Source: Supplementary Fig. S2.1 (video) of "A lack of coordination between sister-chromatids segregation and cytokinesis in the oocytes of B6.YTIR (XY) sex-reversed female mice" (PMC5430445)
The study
The authors compare mature (metaphase II, MII) oocytes from B6.Y TIR sex-reversed XY female mice with those from their XX littermates. They activate the oocytes without sperm (parthenogenetic activation) and follow the second meiotic division.

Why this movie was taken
From its number and the order of the five types in the matching figure, it should be the example from an XX female, the normal comparison; the file itself has no genotype label. MII oocytes that had already extruded the first polar body were placed in Ca2+-free M16 medium with 10 mM SrCl2 and filmed on an inverted microscope at 37 °C and 5% CO2. It is a single grey-scale transmitted-light view, with no fluorescent marker visible in the frames supplied. Hoechst 33342 was added only after filming. One oocyte is centred, with parts of neighbours at the edges. Whether it matured in vivo or in vitro is not stated. No clock or scale bar is seen; the frame interval is not given.

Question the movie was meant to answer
What visible changes does an oocyte from an XX female go through after activation, and when?

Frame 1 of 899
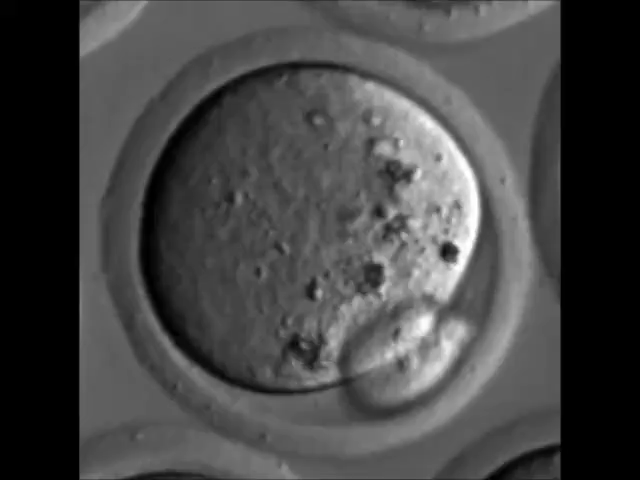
The oocyte is most likely still held at metaphase II: one polar body sits beside it in the perivitelline space, its surface is smooth and rounded, and there is no second protrusion, cleavage furrow or pronucleus. It fills most of its zona pellucida, the glycoprotein coat, and the polar body, the small cell that took half the homologues at meiosis I, lies partly over the oocyte's margin, where the cell flattens. Dark granular clusters, probably aggregated organelles or lipid-rich inclusions, are concentrated in the half nearer the polar body. The spindle cannot be made out; in mouse eggs it usually lies under an actin-rich cortex near the first polar body, although the polar body can drift.

From other work, cytostatic factor (Emi2) maintains the arrest by restraining APC/C, which keeps cyclin B–CDK1 high and securin intact. Sperm normally ends it with calcium oscillations; here strontium evokes similar oscillations, so CaMKII triggers Emi2 destruction, chromatids separate and the cell should expel a second polar body, then form a pronucleus. Without sperm, the movie tests the egg's own ability to do this, probably as the XX reference for XY eggs. This single frame cannot show whether calcium signalling has already begun.

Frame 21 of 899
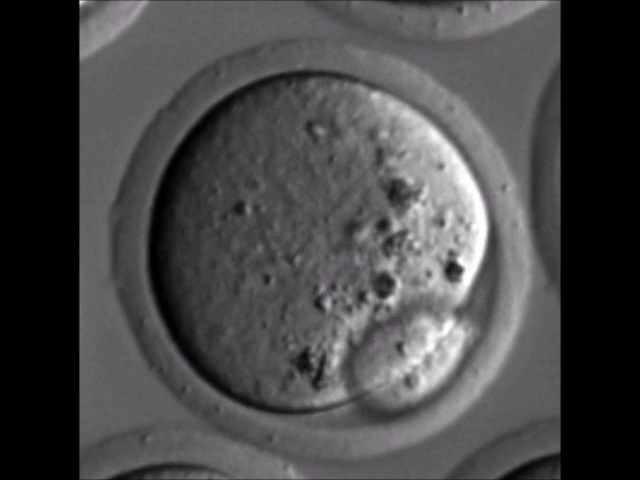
The oocyte shows no sign of having left metaphase II: it has only the original polar body, and its outline bears no new bulge, furrow or flattened patch where a second polar body might form. Its cytoplasm is not entirely still, however. The dark inclusion just under the cortex slides a little over half its own width toward the polar body relative to the round inclusion deeper in, while the other clusters keep nearly the same arrangement. The whole egg and zona also settle, and some inclusions sharpen while others fade with focus, but settling alone would not change the spacing between two inclusions. Slow cortical flow is a probable cause.

This quiet surface does not mean nothing is happening inside. In other mouse eggs, strontium medium evokes calcium oscillations almost at once (PMC7846092), and the breakdown of Emi2 and cyclin B comes before any visible change in shape. The oocyte may therefore already be activating, or may still be arrested; without a calcium or chromosome marker, these frames cannot separate the two.

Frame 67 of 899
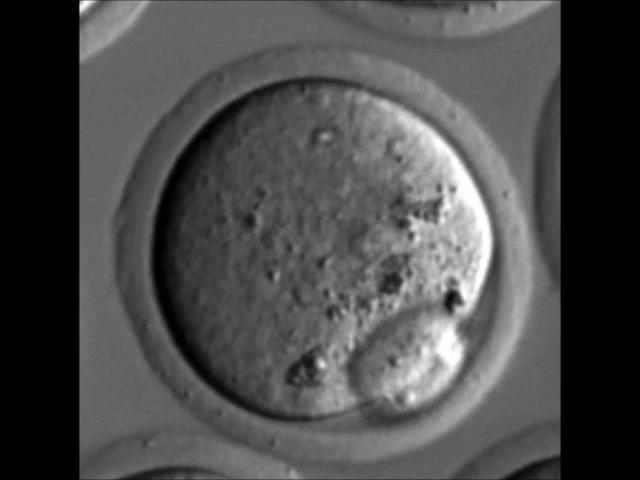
The oocyte is still at or near its metaphase II shape, but its cytoplasm goes on rearranging in a directed way. The dark inclusion under the cortex slides steadily along the margin toward the polar body, over about 10° of the egg's outline at constant depth, and ends close to the cleft between the two cells. The largest cluster farther from the polar body loosens and shifts outward toward the cortex. The round inclusion deeper in stays nearly in place at first, then shifts a shorter way in the opposite direction. Neighbouring organelles therefore move differently, which drift of the whole oocyte cannot explain, although focus may account for some of the changes in cluster shape.

Slow actomyosin-driven flow or cortical movement is a probable cause. In other mouse eggs, Arp2/3-driven actin streams cytoplasm at metaphase II, and calcium rises after activation also bring cytoplasmic movements, so this motion alone does not show that the strontium has worked. The margin carries no second bulge or furrow, so second polar body extrusion has not visibly begun.

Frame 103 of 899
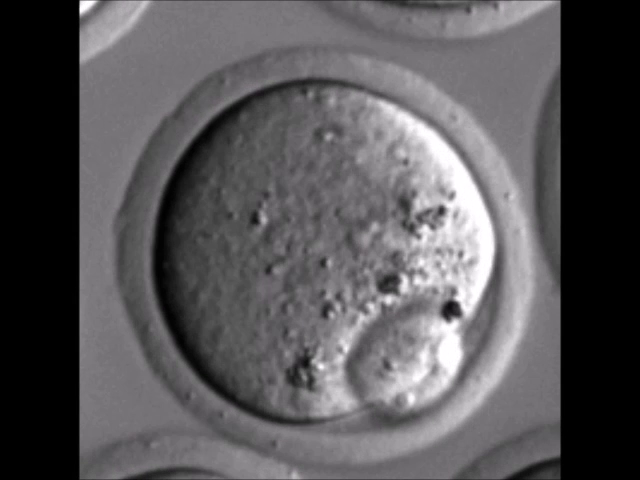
The oocyte keeps its metaphase II form while the slow rearrangement under its cortex continues. The dark inclusion at the margin creeps a little farther into the cleft beside the polar body, and the granular cluster above it shifts slightly the same way, while the round inclusion deeper in barely moves. That gradual difference between cortical and deeper material fits weak actin-driven flow near the cortex, though the polar body's sharper edge suggests that a small focus change or tilt contributes.

The flattened stretch of margin leading to the cleft was already present, and no second bulge or furrow has formed there. If strontium has triggered Emi2 loss, the egg is probably still in the interval before anaphase forces reshape the cortex; continued arrest would look the same.

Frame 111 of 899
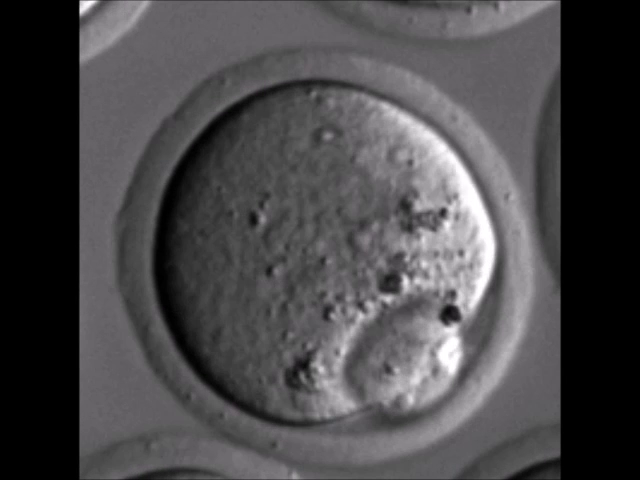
The oocyte still shows no definite exit from metaphase II: it has one polar body, and no furrow or separate second protrusion has formed. The dark inclusion under the cortex edges slightly farther along the polar body's border, while the deeper round inclusion almost holds its place and the granular cluster between cortex and interior becomes a little more compact. The slow cortical flow inferred earlier therefore probably continues, although the whole egg also settles slightly and part of the shift belongs to that.

The margin beside the polar body keeps its curvature, and the shoulder where it ends is no sharper than before. In other mouse eggs, the cortex over the spindle folds inward and bulges as anaphase II begins (PMC8448345). Nothing like that is visible here, so these frames do not yet show that strontium has released the arrest.

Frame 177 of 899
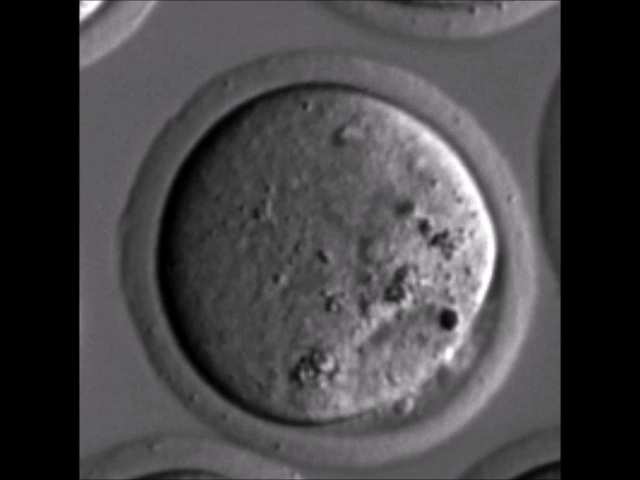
The first polar body most likely breaks down here, and the oocyte begins to relax into the space it leaves. The polar body keeps a sharp, strongly refractile edge for about the first half of the interval. It then loses that edge between two successive recorded images, leaving pale material and small vesicles in the perivitelline space. Membrane rupture and loss of contents would explain this better than slow shrinkage. Fusion back into the egg is less likely given the residue outside, but cannot be excluded. First polar bodies often degenerate in mice, so this does not report activation.

The oval contour that remains is probably the dent the polar body pressed into the egg. It fades more gradually while the margin beside it fills outward, as expected if cortical tension rounds the egg once the load is gone. The shoulder at the far end of that margin outlasts the polar body, so pressure from the polar body alone does not explain it. The inclusion under the cortex, which had been sliding until the rupture, now nearly stops. No second polar body or furrow appears.

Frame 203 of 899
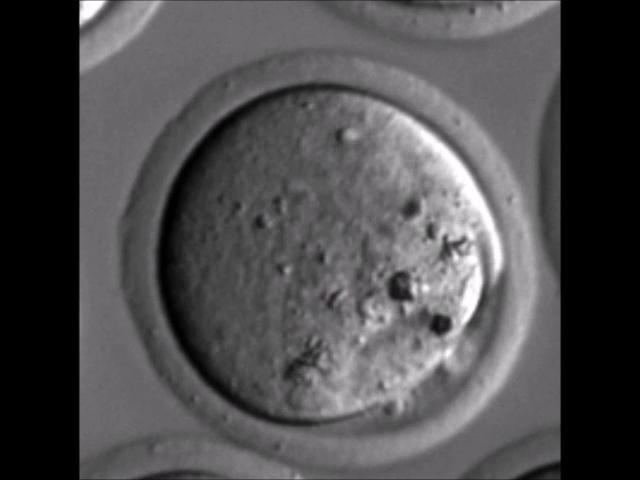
The oocyte now probably begins anaphase II: its cortex sharpens into a corner at the old shoulder of the margin, well away from the first polar body's remains, and then folds inward there. By the end a curved lip overhangs a newly convex stretch of margin, and the cleft between them deepens. Passive rounding after loss of the polar body would smooth the surface, so local contraction fits better. The division therefore starts beside the polar body's former site rather than under it, and the shoulder was probably close to the spindle.

In other mouse eggs, the two chromatid sets of a spindle lying along the cortex each raise a protrusion, with a RhoA-driven furrow between them, before the spindle rotates and expels one set (PMC8448345). This fold may be that furrow; without a chromosome marker, neither side can be named the future second polar body, and nothing has separated yet.

The middle granular cluster condenses into a dense, rounder body, perhaps by organelle aggregation, though focus may contribute.

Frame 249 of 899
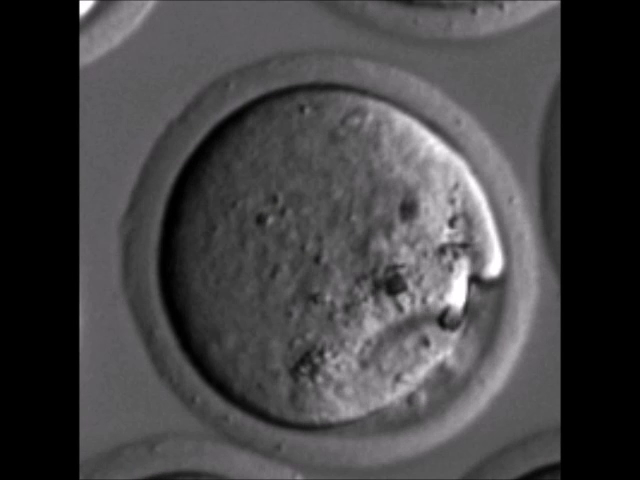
The oocyte is probably carrying anaphase II cortical contraction further, with the fold now looking more like a cleavage furrow. After little initial change, the convex stretch below the lip draws inward and flattens fairly quickly, and the cleft opens into a sharp step. Later, a shoulder appears on the lip's far side, so the lip becomes a bulge with two distinct borders. Relaxation after polar body loss would not sharpen the surface like this.

The branched cluster beside the cleft is squeezed into a narrow band, and small inclusions line up along the bulge's base, leaving its rim clear. Organelles are probably being excluded from actin-rich cortex, as over meiotic spindles in other mouse eggs. This makes the bulge a candidate second polar body, but it remains broadly continuous with the egg.

The marginal inclusion stops sliding and, late, moves back and outward to the surface. It ends at the far end of the flattened stretch from the cleft, where the old oval contour meets the margin and darkens; this may be a deepening groove rather than only the old dent. The middle cluster looks ragged again, so its condensation at frame 203 was not lasting.

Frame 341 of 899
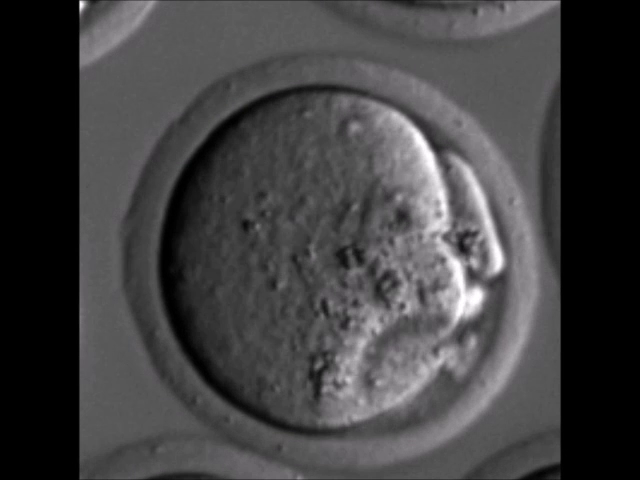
The oocyte has now carried out most of second polar body extrusion, so strontium almost certainly released it from metaphase II. The bulge hardly changes at first. Then a new cortical border quickly appears along its inner side, opening from its far end toward the notch, and the bulge becomes a slim cell pressed against the zona. An actomyosin ring probably drives this asymmetric cytokinesis, expelling one chromatid set and keeping most of the cytoplasm in the egg.

The inclusions at the bulge's base end up inside the polar body and gather into a clump, so the organelle exclusion I proposed at frame 249 was incomplete. The egg's border stays pinched opposite this clump, where a faint granular line runs inward. This may mark the remaining midzone or midbody, and abscission cannot be judged.

The egg's squared margin beside the pinch rounds into a lobe, perhaps over the retained chromatids, as the second protrusion does in other mouse eggs (PMC8448345). The dark inclusion that had reached this margin flattens and disappears early, by dispersal, expulsion or loss of focus. Later a small refractile bleb swells between the lobe and the new polar body and remains at the end; it may be weakly anchored membrane pushed out by cortical tension. The central cluster separates into two. No pronucleus is visible.

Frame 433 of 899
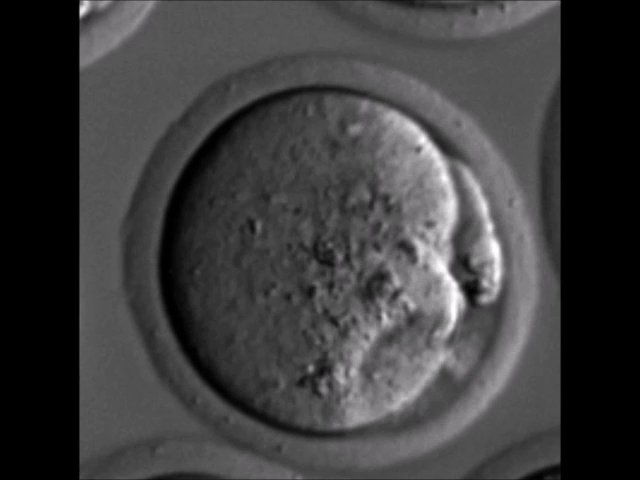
The oocyte keeps its second polar body while the cortex around the division site is still being reshaped. The polar body persists as a slim cell with a continuous inner border and does not regress, so cytokinesis is probably succeeding, although a thin midbody bridge could remain. It also begins to slide: its thicker end advances about 10° around the egg, across the lobe, as its inclusions shift into that end.

The refractile bleb between the lobe and the polar body holds its size, then shrinks within a few images and is gone well before the end, as a bleb does when cortex re-forms beneath it. The egg's pinch becomes an oblique crease between the lobe and the neighbouring margin, which then swells outward while the lobe flattens slightly. In other mouse eggs, the protrusion over the retained chromatids collapses before the cytokinetic ring closes (PMC8448345), so a persisting lobe fits a division not yet finished rather than full relaxation. The line I read as a possible midzone at frame 341 was perhaps a surface fold.

Inside, the inclusion near the pinch breaks up and the central clusters loosen into scattered granules around the clearer lobe. This probably reflects renewed cytoplasmic movement, and in other activated eggs material flows from the division site toward the centre (PMC8448345). No pronucleus is visible.

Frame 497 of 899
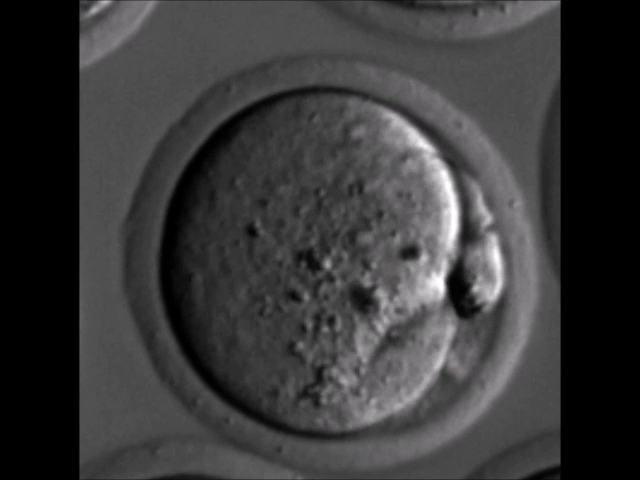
The egg is rounding up after meiosis II, as the lobe beside its second polar body subsides into the main cell. The oblique crease is lost first. The margin next to the polar body then fills out steadily, while the lobe narrows and, late in the interval, shrinks to a small point at a notch. In other mouse eggs, the protrusion over the retained chromatids collapses late in spindle rotation, while myosin II gathers in it (PMC8448345); this lobe is probably that protrusion. The retained chromatids may therefore now be moving inward, but no pronucleus is visible.

The polar body remains outside the egg and keeps sliding, its thicker end advancing about another 7°. That end swells and its inclusions pack into a dark mass, while the other end thins and finally shows a nick. The small cell is probably rounding up, though early fragmentation is possible.

Inside the egg, organelles gather into compact clumps, with some focus contribution. The oval contour left by the first polar body persists, and as the lobe shrinks its upper edge darkens into a new crease that reaches the surface at the notch. The old dent may be folding as the cortex around it moves.

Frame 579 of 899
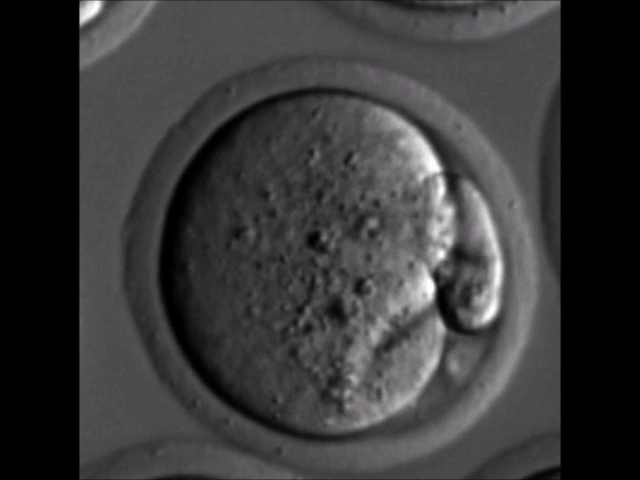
The second polar body is rounding out into a smooth, fuller cell and continues to slide around the egg, whose cortex beside it is being remodelled again rather than simply relaxing. The polar body's thicker end advances about another 7°. The nick in its thinner end disappears early and that end fills out, so the early fragmentation I suggested at frame 497 now looks unlikely. Its dark mass loosens into scattered granules as the end near the notch enlarges.

The egg's neighbouring margin gradually flattens and, late, turns lumpy, while the notch sharpens. The convex flank that now stands out beyond the crease is the area the first polar body once dented, not the lobe that collapsed; only a small point of that lobe remains at the notch. Pressure from the fuller polar body, which now seems to overlap the egg, probably contributes, along with renewed local cortical contraction. A dark inclusion moves outward to this margin and breaks up there, consistent with cytoplasmic flow toward the cortex.

A small round outline appears deeper in the cytoplasm and persists. It could be a vesicle or a very early pronucleus; without visible nucleoli or a DNA marker, I cannot say which.

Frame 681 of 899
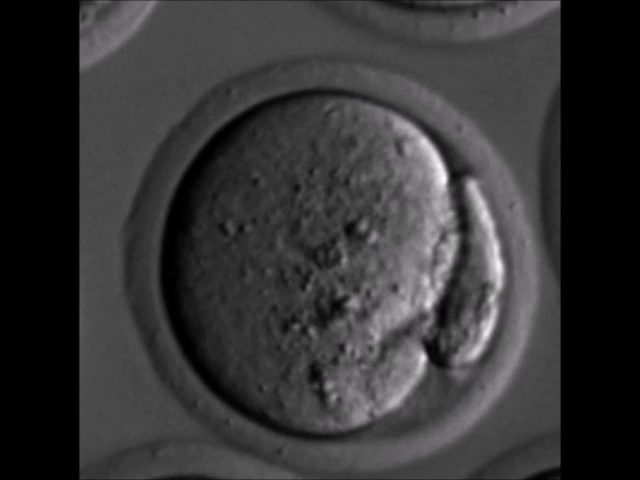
The second polar body slides faster around the egg and stretches out while the egg's cortex beside it rounds up. A lens-shaped, lumpy patch with a distinct outline appears where the two cells meet. Throughout, the polar body's granular end advances along the perivitelline space, about 15° in all and quickest in the middle of the interval, and it comes to lie over the pale first-polar-body residue; the other end tapers and follows late. A compact dark spot shows briefly where the polar body, crease and egg meet. It could be a residual link or only overlapping borders. Meanwhile the patch narrows and the egg's flattened margin becomes convex. The patch is probably overlap between the cells, perhaps with ruffled cortex, so the lumpiness at frame 579 need not mean renewed contraction. Recovering egg curvature probably presses the soft polar body against the zona.

The fuller, rounder polar body shape was therefore temporary. Its granules spread and the sharp border around them fades, suggesting its contents are remixing. The original notch smooths away, leaving the step at the crease.

The small round outline deeper in the egg neither enlarges nor shows nucleoli, which favours a vesicle or inclusion over a forming pronucleus.

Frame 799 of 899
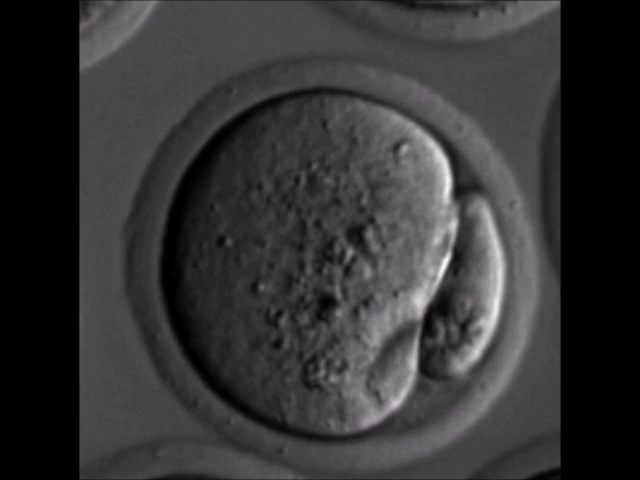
The second polar body is settling into a smooth, fuller, crescent-shaped cell, and the egg's cortex moulds to it. Early on, the polar body slides a little farther around the egg, by about 6°, and then stops, while the lumpy patch between them shrinks and disappears. It then thickens more slowly, its tapered end blunts and its ruffled rim becomes smooth, probably as its own cortical actomyosin quiets. The cell does not regress or fragment, which further supports successful cytokinesis.

Its granules regroup into a dark cluster near the crease, so the remixing I suggested at frame 681 was not lasting.

The egg's facing margin flattens and then indents, so its convexity at frame 681 was also temporary. Polar body pressure probably contributes. A kink there grows into a small lip late on, so local cortical ruffling or renewed overlap remains possible.

The free edge of the flank beyond the crease straightens, and the crease more clearly bounds a granule-poor area. This boundary reaches the surface and lies where the first polar body's dent was, so a fold fits better than a pronucleus. Late on, a small pale round body appears among the central clusters. At roughly a fifteenth of the egg's diameter and without visible nucleoli, it is more probably a vesicle than a formed pronucleus.

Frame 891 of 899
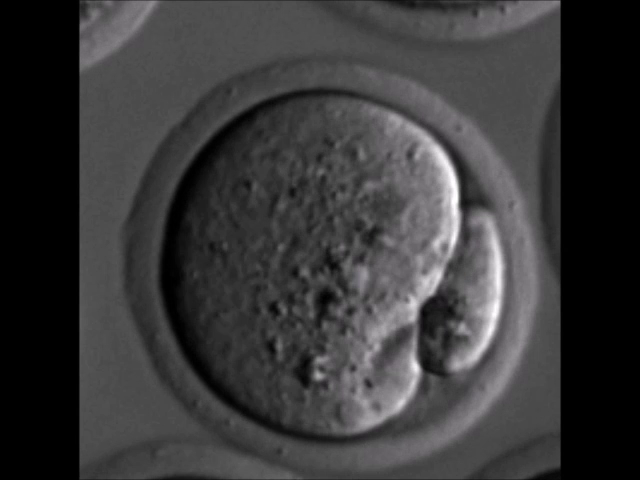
The egg is regaining its curvature beside the second polar body, which shortens and settles into the notch between the egg's main margin and the flank beyond the crease. The indented margin fills out gradually and is clearly convex by the end, while the small lip seen at frame 799 merges into it. That indentation and lip were therefore temporary. The polar body no longer slides: its granular end stays in place and forms a rounded shoulder against the egg while its narrow end draws back by about 10° of the egg's outline, and its granules pack into a darker mass. Cortical tension in both cells probably drives this mutual moulding. The polar body is still retained, although abscission remains unproven.

The crease and flank persist without sealing off a round nucleus. Inside the egg, the central clusters loosen into finer granules, probably through continuing cytoplasmic movement. The small pale round body beside them becomes clearer, persists and does not clearly enlarge; it could be a vesicle or a small early pronucleus. A faint, smoother patch appears late beneath the convex cortex and could also be an early pronucleus or a focus effect. Neither shows nucleoli. The egg has visibly completed polar body extrusion, but not demonstrably entered interphase.

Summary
The oocyte waits at metaphase II because Emi2 restrains APC/C. From other work, strontium-evoked calcium oscillations destroy Emi2, so chromatids separate and the cortex expels one set. Only the shape changes are visible here. Times are frame numbers because no clock is given; the file holds about 100 recorded images, each shown for roughly nine frames.

The egg kept its metaphase II form through frame 111, while an inclusion under its cortex slid about 20° toward the first polar body. That polar body ruptured between frames 139 and 149, leaving residue and a dent. The cortex folded inward by 203, at a shoulder well away from the residue, and formed a stepped notch by 249, probably anaphase II contraction. By about 295 a new border had marked off the second polar body, implying asymmetric actomyosin cytokinesis; a bleb came and went beside it (about 305–377). The egg's other protrusion, a lobe perhaps over the retained chromatids, collapsed by 497, as in other activated mouse eggs (PMC8448345). The polar body then stayed outside, having slid about 45° around the egg between 341 and 763 before stopping, while the egg's margin repeatedly flattened and rounded. Organelles, at first clustered toward the polar-body side, spread through the central cytoplasm.

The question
The movie answers partly. The visible sequence is a quiet surface with slow internal movement (frames 1–139), first polar body breakdown (139–149), cortical folding (177–249), second polar body formation (249–341), lobe collapse (433–497), then polar body sliding and retention with continued cortical remodelling (to 891). Frames 249, 305 and 497 show the key changes most clearly, and 891 shows that the extrusion lasted.

The order is clear, but the timing in minutes is unknown, as is the delay from strontium addition. Chromatid separation, abscission and interphase entry are not shown. A small pale round body (from about 791) and a faint patch near the end are not convincing pronuclei. The file carries no genotype, and one egg cannot define the normal range.

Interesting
1. The first polar body broke down shortly before the cortex folded. I am confident of the order but doubt a causal link: in the companion movie Fig. S2.2 a first polar body also collapses, yet no second one is seen, and in Fig. S2.3 breakdown again precedes a small surface protrusion. Ageing, the medium or filming could cause it. Test by comparing eggs whose first polar body is intact, lost or removed, with a membrane-integrity dye, and with unactivated filmed eggs.

2. The second polar body received granular material that repeatedly clustered in its leading end as it slid. This could reflect a midbody remnant, its chromatin or its own cytoskeletal polarity, and the sliding could come from pressure by the rounding egg or from pull at a remaining bridge. The clustering and sliding are clear; the causes are guesses. Test with live DNA, mitochondrial and microtubule labels, plus a midbody marker.

3. The late crease and convex flank are not the lobe that collapsed by 497. The crease grew from the upper edge of the dent left by the first polar body, and that mark lasted in some form from about 149 to the end. In Fig. S2.2 a similar dent also long outlasted its polar body. Persistence is fairly certain; why it did not smooth out is not. Test with live actin and membrane imaging in three dimensions, and with myosin inhibition after extrusion.

